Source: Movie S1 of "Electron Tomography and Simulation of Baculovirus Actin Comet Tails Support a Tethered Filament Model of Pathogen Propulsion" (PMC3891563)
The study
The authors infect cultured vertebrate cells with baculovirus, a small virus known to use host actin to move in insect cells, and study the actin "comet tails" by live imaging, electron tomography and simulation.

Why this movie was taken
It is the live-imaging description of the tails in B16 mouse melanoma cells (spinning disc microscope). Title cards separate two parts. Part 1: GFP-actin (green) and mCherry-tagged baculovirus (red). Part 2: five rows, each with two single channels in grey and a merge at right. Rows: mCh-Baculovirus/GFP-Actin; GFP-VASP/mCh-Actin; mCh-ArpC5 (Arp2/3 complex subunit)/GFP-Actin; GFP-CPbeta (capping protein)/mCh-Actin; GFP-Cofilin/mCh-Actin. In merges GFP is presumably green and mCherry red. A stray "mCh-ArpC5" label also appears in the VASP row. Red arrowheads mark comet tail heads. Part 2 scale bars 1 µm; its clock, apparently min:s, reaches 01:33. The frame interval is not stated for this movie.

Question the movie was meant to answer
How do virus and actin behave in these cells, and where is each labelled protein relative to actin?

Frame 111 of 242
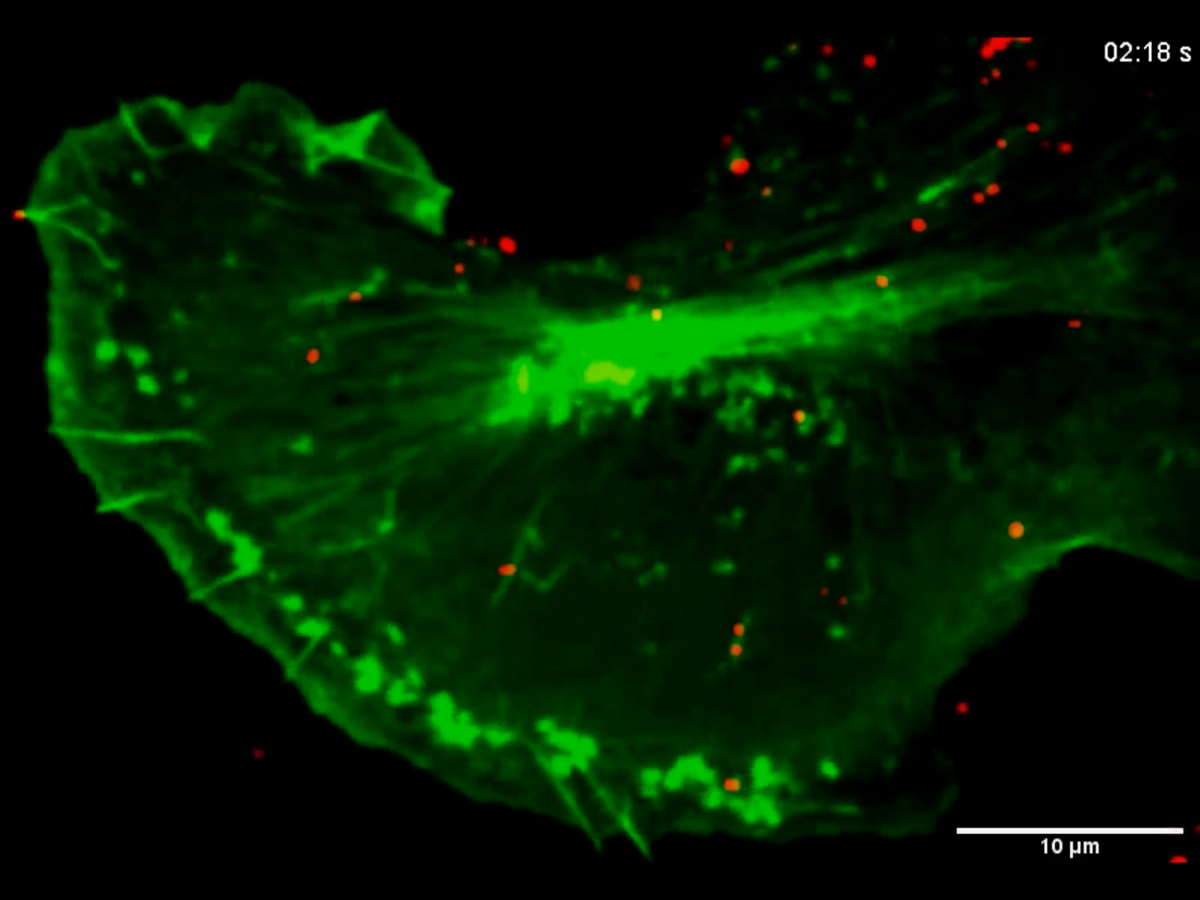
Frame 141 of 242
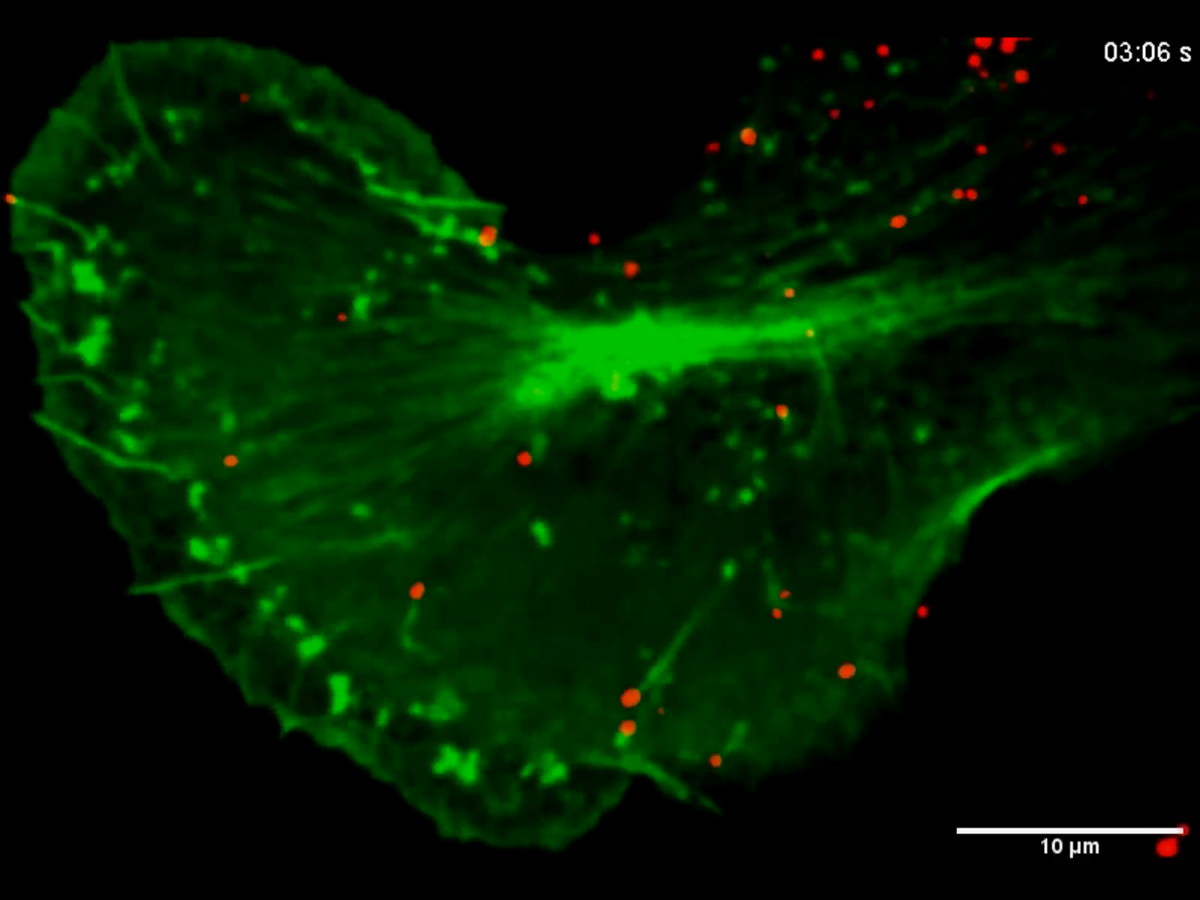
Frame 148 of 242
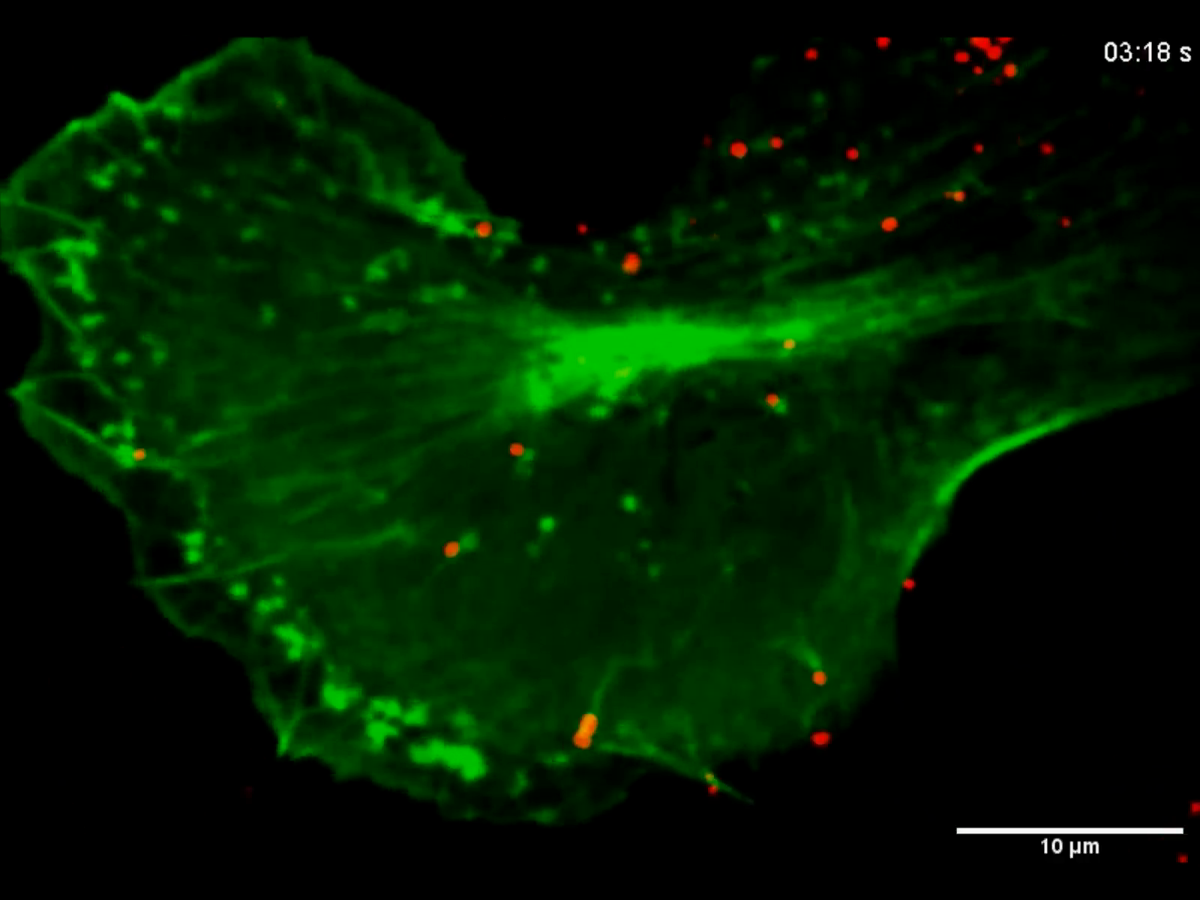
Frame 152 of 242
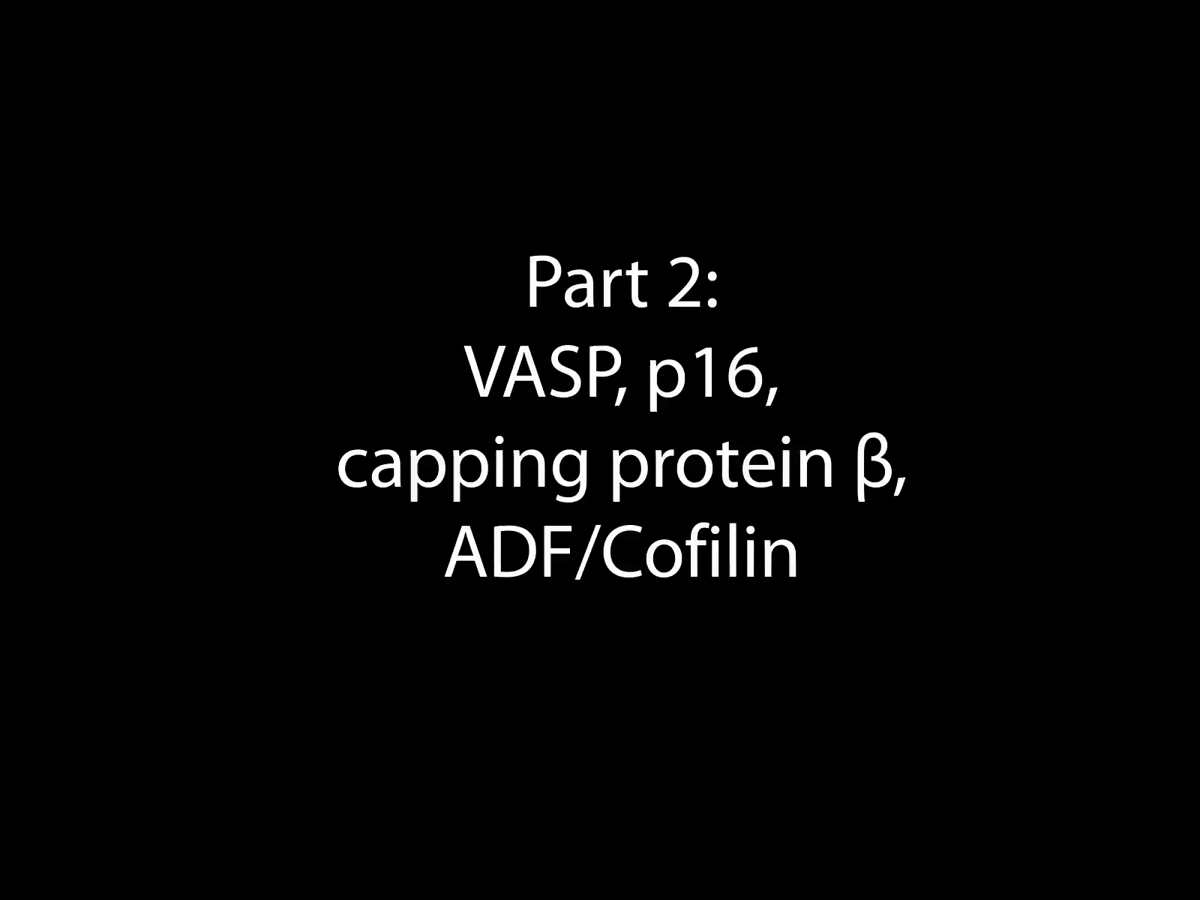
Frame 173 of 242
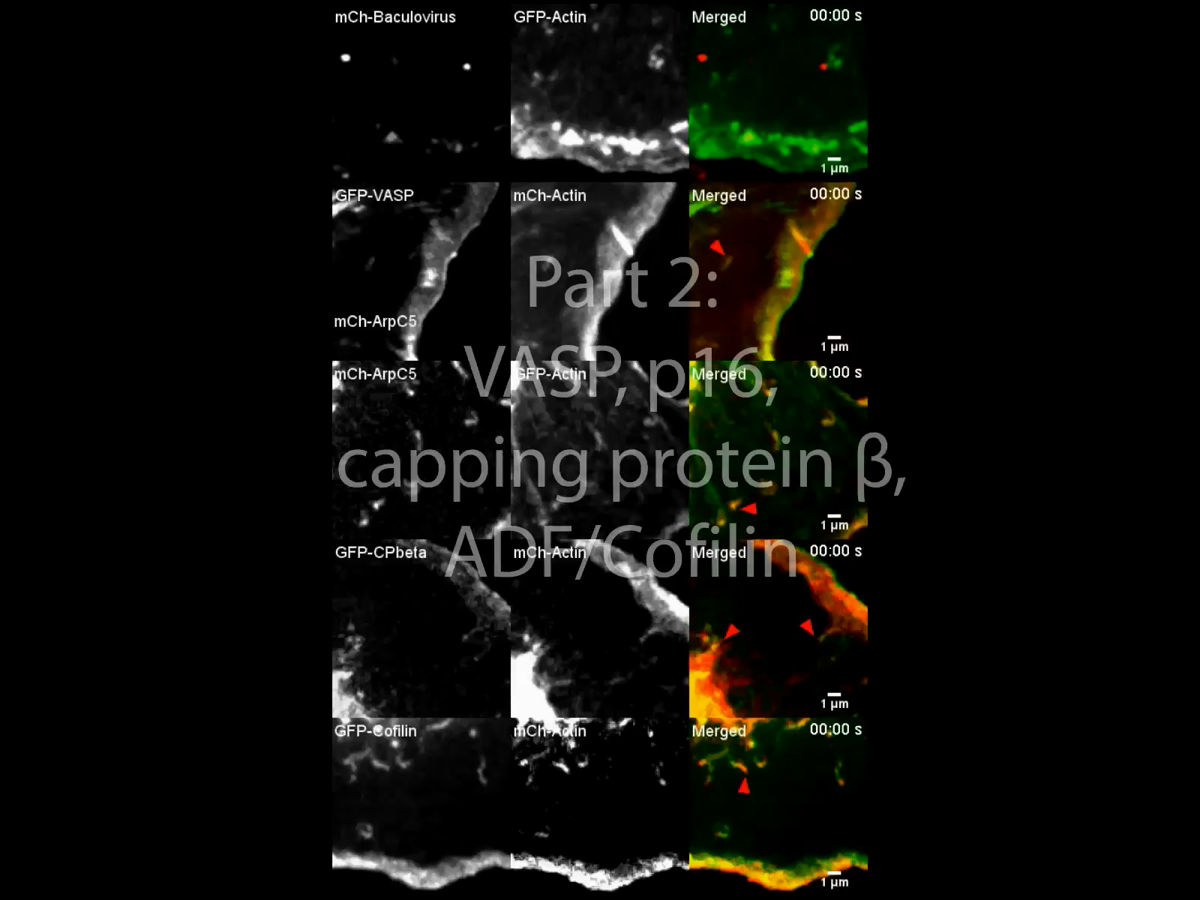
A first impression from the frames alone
One unusually large baculovirus particle trails a very long, nearly straight tail at ordinary speed. Frames: the large particle trails a streak near 7 µm at 186 s (at least the nearer ~5 µm on its own path), while other viruses moving at about the same 0.4 µm/s keep tails of about 2-3 µm. The tail is straighter than most. Inference: the particle may be a cluster or paired virions pushed by a wider, more crosslinked or more filament-rich network that takes longer to disassemble and steers straighter. If so, load size changes tail persistence and directionality without changing speed. A crossing virus or a cellular bundle may have added the far end.

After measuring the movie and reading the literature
Large virus spot's long tail is probably ordinary
In one cell, one large virus spot briefly trailed about 7 micrometres of actin, but the same spot had tails of about 1 to 4 micrometres shortly before, and among 37 tracked viruses no link between spot size and tail length could be detected.

The decisive test, counting capsids in the large spot, cannot be run here, and one test I could run went partly against my reading: late in its run, this tail faded more slowly than those of its neighbours.

Baculovirus moves in these melanoma cells by building an actin tail behind it. The first reader saw one large red spot with a long straight tail and suggested that a bigger load, perhaps several capsids, makes a longer-lasting, straighter tail without changing speed.

The event is real, in one particle of one cell. The spot covers about 270 display pixels, three times the typical one, and moves at an ordinary 0.43 µm/s. Its tail reaches 7.4 µm at frames 143-144, while rotated control paths give a median of zero.

Spot size alone does not explain this. The same spot, unchanged in size, had tails of 1 to 4 µm from frame 124 to 137, and its early tail faded quickly. No relation between size and length was detected in 37 tracks. In the 26 with enough frames the correlation is zero, but the interval runs from -0.41 to 0.40, so a moderate effect could hide. Six other large-spot tracks have tails up to 5.0 µm only.

The far end is not purely this virus's work. The streak ends on an actin spot that was there more than twenty frames before the virus came, and the last part leaves the virus's path. Small viruses cross nearby.

Some evidence stays with the first reader. After contaminated tracks are dropped, only 2 of 32 other tracks ever score above 5.5 µm, and both lie among parallel fibres. Yet slow fading is not unique: 4 of 16 other tracks reach the same level at some time, some perhaps through crossings.

The source paper gives the context. Tails average 3.8±1.8 µm and lengthen with speed. At this speed the line reads roughly 5.7 µm. The excess, about 1.7 µm, is within the plotted scatter, but no slow tail in that plot exceeds about 6.7 µm. Figure S2 shows dim spots with tails of about 4-5 µm, so a bright spot is not needed. The paper does not test particle size.

Part 2 row 1 is the same cell and ends before the event, so nothing here repeats it.

I judge ordinary variation plus a chance join with an older actin spot most likely, at about 70%, and a cluster effect about 15%. Length and timing are seen; cause is untested.

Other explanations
1. Cluster or paired capsids leaving a longer-lived, straighter tail (about 15%). For: large spot; straight run; slow late fading not shared by neighbours' median; clusters are plausible, since the buffer was chosen 'to avoid clustering'. Against: same spot had short, fast-fading tails earlier; no size relation in 37 tracks (median length rho=-0.22 p=0.19; maximum -0.07 p=0.67; speed -0.05 p=0.77; straightness 0.16 p=0.34; turning angle -0.20 p=0.37 in 23 tracks); 6 other large-spot tracks, 21 frames, have median 2.4 and maximum 5.0 µm. Moderate effects are not excluded.
2. Streak is an older cell bundle (about 5%). For: ends on a static actin spot. Against: little signal on the path before arrival (median 4, against 40 at 3 s after); it grows behind the virus.
3. Slower actin turnover in this region or late in the movie (about 5%). For: this particle's own change from fast to slow fading. Against, now measured: 8 other tracks in the same late images fade as usual; very local effects remain possible.
4. Other, including a focal change of tail or virus (about 5%). Focus or clipping could also make the spot look large.

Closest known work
Nearest: PMC3891563 (source, opened): same cell and quantity; gives the spread of tail length and its dependence on speed, not on particle size. What is left as new is only the unproven question of capsid number.
PMC10883800 (opened, passages): vaccinia; states that the amount of phosphorylation-competent A36 influences tail length and speed, and finds speed related inversely to Nck number. Different virus; molecule counts, not clusters.
PMC3281059 (opened, passages): nanofibres and beads in vitro; particle geometry changes speed, bundling sustains motility. No virus, no clusters.
PMC2699634 and PMC3486854 (not opened, search openings only): ActA polarity and Listeria speed; ellipsoidal beads.

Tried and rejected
My first report said this tail fades like the others; that holds for the whole run but not for the late part, so it is withdrawn. Automatic length is inflated by crossing tails, fibres and puncta: tracks 14, 62, 64 and 66 dropped, and tracks 24 and 38 are doubtful by eye. Maximum length rises with the number of frames measured (rho 0.52, p=0.006), so maxima are not compared between tracks without caution. The sideways ridge search jumped to the static spot beyond about 20 px. Mean green is steady (35-40), so bleaching does not explain the growth. First match of Part 2 to Part 1 returned nothing; redone in a check. Literature searches found no direct test of cluster size against tail length.

